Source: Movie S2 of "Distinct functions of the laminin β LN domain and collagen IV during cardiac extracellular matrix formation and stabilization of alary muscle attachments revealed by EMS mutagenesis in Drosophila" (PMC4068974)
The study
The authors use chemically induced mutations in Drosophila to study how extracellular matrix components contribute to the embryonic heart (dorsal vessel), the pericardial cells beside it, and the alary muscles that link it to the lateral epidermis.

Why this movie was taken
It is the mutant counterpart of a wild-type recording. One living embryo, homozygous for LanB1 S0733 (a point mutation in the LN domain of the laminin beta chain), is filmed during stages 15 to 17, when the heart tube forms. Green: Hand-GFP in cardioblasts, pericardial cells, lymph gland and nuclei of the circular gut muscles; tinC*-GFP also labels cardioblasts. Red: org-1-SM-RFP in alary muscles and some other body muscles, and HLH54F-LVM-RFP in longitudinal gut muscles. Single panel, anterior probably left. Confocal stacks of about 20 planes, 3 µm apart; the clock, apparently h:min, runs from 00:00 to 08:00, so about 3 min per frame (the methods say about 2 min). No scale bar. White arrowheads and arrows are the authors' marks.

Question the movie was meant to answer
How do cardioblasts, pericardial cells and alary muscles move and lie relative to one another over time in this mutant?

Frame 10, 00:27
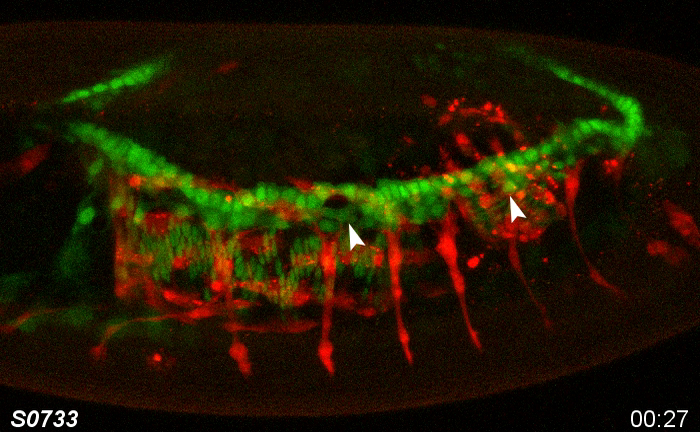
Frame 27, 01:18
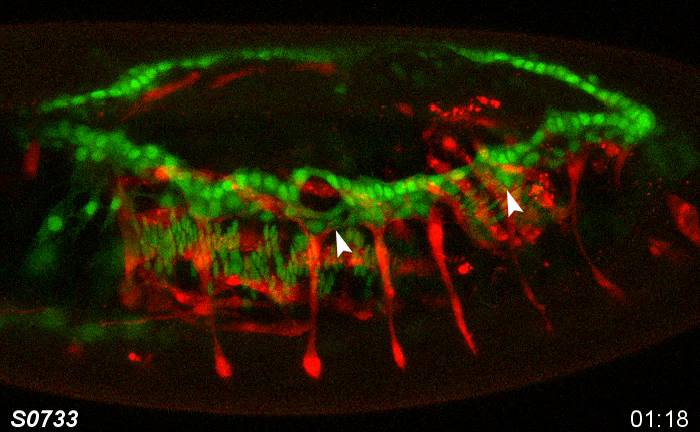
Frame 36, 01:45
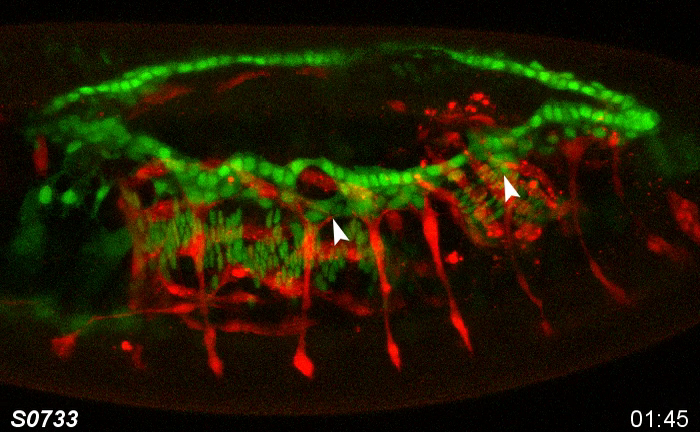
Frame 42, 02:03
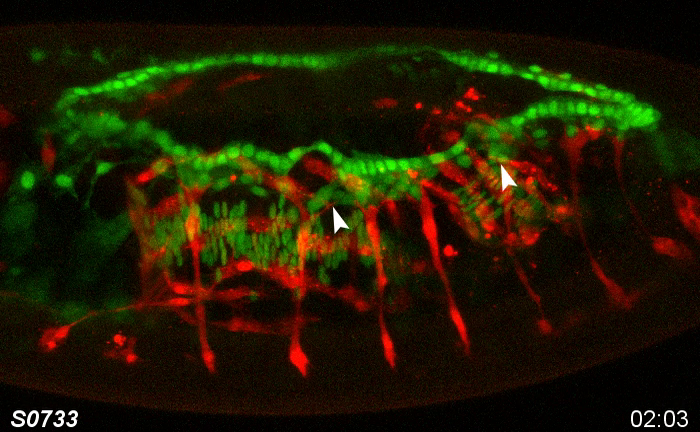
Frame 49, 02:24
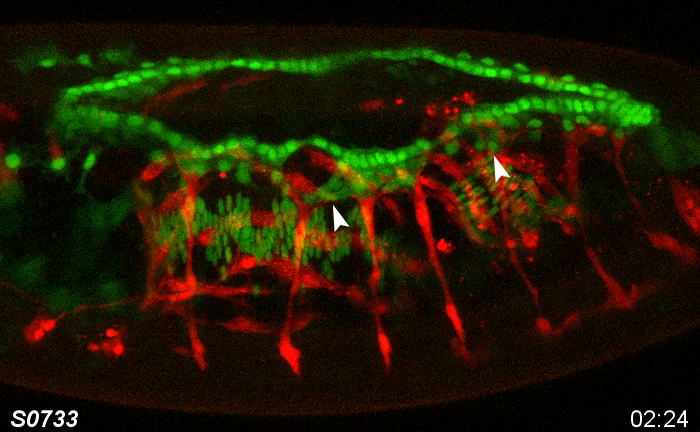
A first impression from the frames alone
The breach opens, pauses, reopens and then closes without visible reattachment. The opening appears by 00:12, holds its size from 01:18 to 01:45, peaks near 02:24, is a slit by 03:51 and is unresolved by 04:36. The cardioblast bridge never breaks. Inference: this non-monotonic course does not fit simple progressive tearing. Elastic tissue loaded by closure and later unloaded, or late adhesion that re-forms, could each explain it. The surviving clump stays on the muscle ends throughout, so the weakest interface is the cardioblast side.

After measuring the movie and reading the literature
Gap beside mutant fly heart opens, then closes
In one fly embryo with faulty laminin, a hole opens between the row of heart cells and its companion cells as the heart row moves up, then closes after the heart row slows and the companion cells come up to it; why it closes, and whether the cells stick together again, was not tested.

First, what could not be tested. No matrix, integrin or membrane label, no z-stacks and no tension measurement are available, so the cause of opening and closing, and whether the layers re-attach, is untested. The one available comparison, the movie without alary muscles, is mixed: 1 of 3 marked cells returned.

The hole itself is real: one hole in one LanB1 embryo. A dark, rounded gap appears under an arch of cardioblasts, between them and the pericardial cells beside an alary muscle. It grows from about 20 to 1,060 square pixels by frame 28, stays near 1,000 until frame 36, then grows again. Its height peaks at about 45 pixels around 02:09-02:27, falls to about 8 by frame 78, and is not resolvable by frame 94. The bridge stays intact and the site looks flush to the end. 'Reopens' overstates it: the hole never closed before its second growth.

Following each edge explains much of the time course. From frame 20 to 44 the cardioblast edge moves up about 39 pixels and the pericardial edge only about 16. In the plateau both move about 12, so it is equal speed, not a halt. From frame 44 to 62 the cardioblasts nearly stop while the pericardial edge rises more than 30. Lag followed by catch-up is the simplest reading. Two measurements go against it as the whole story: the pericardial edge first shifts ventrally, like recoil, and from frame 62 to 82 the cardioblast row moves back about 6 pixels towards the pericardial cells. Elastic flattening may therefore contribute, as may projection.

In org-1;LanB1, one marked pericardial cell goes from 39-47 pixels to 16-23 pixels from its row. A second stays away and a third moves off. So return can occur without alary muscles but is not the rule. The wild-type movie shows no bounded hole, judged by eye; the posterior LanB1 movie shows none in view.

The reader was right that progressive tearing fails here. The claim that the cardioblast side is weakest is not established, since the pericardial rim also parts.

The source paper marks this site in Figure 5E-G, open at 180 min and closed at 330 min, and describes cells 'lagging behind'. It does not discuss the closing. Residual, spotty laminin and nidogen fit a weakened linkage. The lonely heart/pericardin work describes later, irreversible detachment. Five main figures and three additional figure files were not opened. What is left as new is a measured time course of a gap already pictured.

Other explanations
Not exclusive. (1) Elastic or passive unloading (about 40% that it contributes). For: bowed CB arch that flattens, early ventral PC recoil, CB row moving back in f62-f82, closing starts when CB advance stops. Against: one lone PC returned in S6 without alary muscles, though other tissues could still have pulled it. No tension measurement. (2) Late re-formed adhesion: cannot tell. For: layers flush from about f90 to f161. Against: GFP in nuclei and cytoplasm cannot show adhesion or matrix; apposition is not attachment. (3) Projection effect, PCs tucking under the CB row as it rolls dorsally (about 20% as main cause of closing). For: projection of 3 um planes, dorsolateral view. Against: the clump rises in a continuous sequence and the hole also narrows along the body axis. No z-stack to test it. (4) Unlabelled cell or bubble coming and going (about 8%). For: strikingly round outline at f15-f40. Against: outline becomes angular and the deeper red band shows through; not excluded. (5) Simple progressive tearing: rejected for this hole, since it closes and stays closed.

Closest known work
Nearest: PMC4068974 (source, opened): same embryo and site, lag and weakened association; Fig. 5E-G shows it open then closed. Left as new: only the measured time course and the explicit statement that this gap closes. PMC3708815 (lonely heart/pericardin, opened): PC detachment from a weakened cardiac matrix, and cites PC detachment in lanA and lanB2 mutants; differs in being larval, progressive and described as irreversible, with small gaps already in embryos. PMC3305622 (integrins in cardioblasts, opened): integrin/laminin needed for CB alignment, Pericardin redistributed around PCs; no PC lag or recovery in the passages read. PMC7259718, PMC5936059, PMC13227416, PMC10822924: abstract openings only, not opened; none mentions transient CB-PC separation.

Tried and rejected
Threshold tracking of hole area beyond about f44: leaks, replaced by gap height. Directional zippering from the posterior: much of the edge motion is field drift, so not claimed. Frozen or spliced frames: none. Hole contents: the red is a deeper muscle band. 'Weakest interface is the cardioblast side': not established, because the PC rim at the lower left also thins and parts. General recovery of lagging cells: rejected, 2 of 3 marked S6 cells did not return. Not done: matched gap measurement in the control (comparison is visual), and the second arrowheaded site in S2.

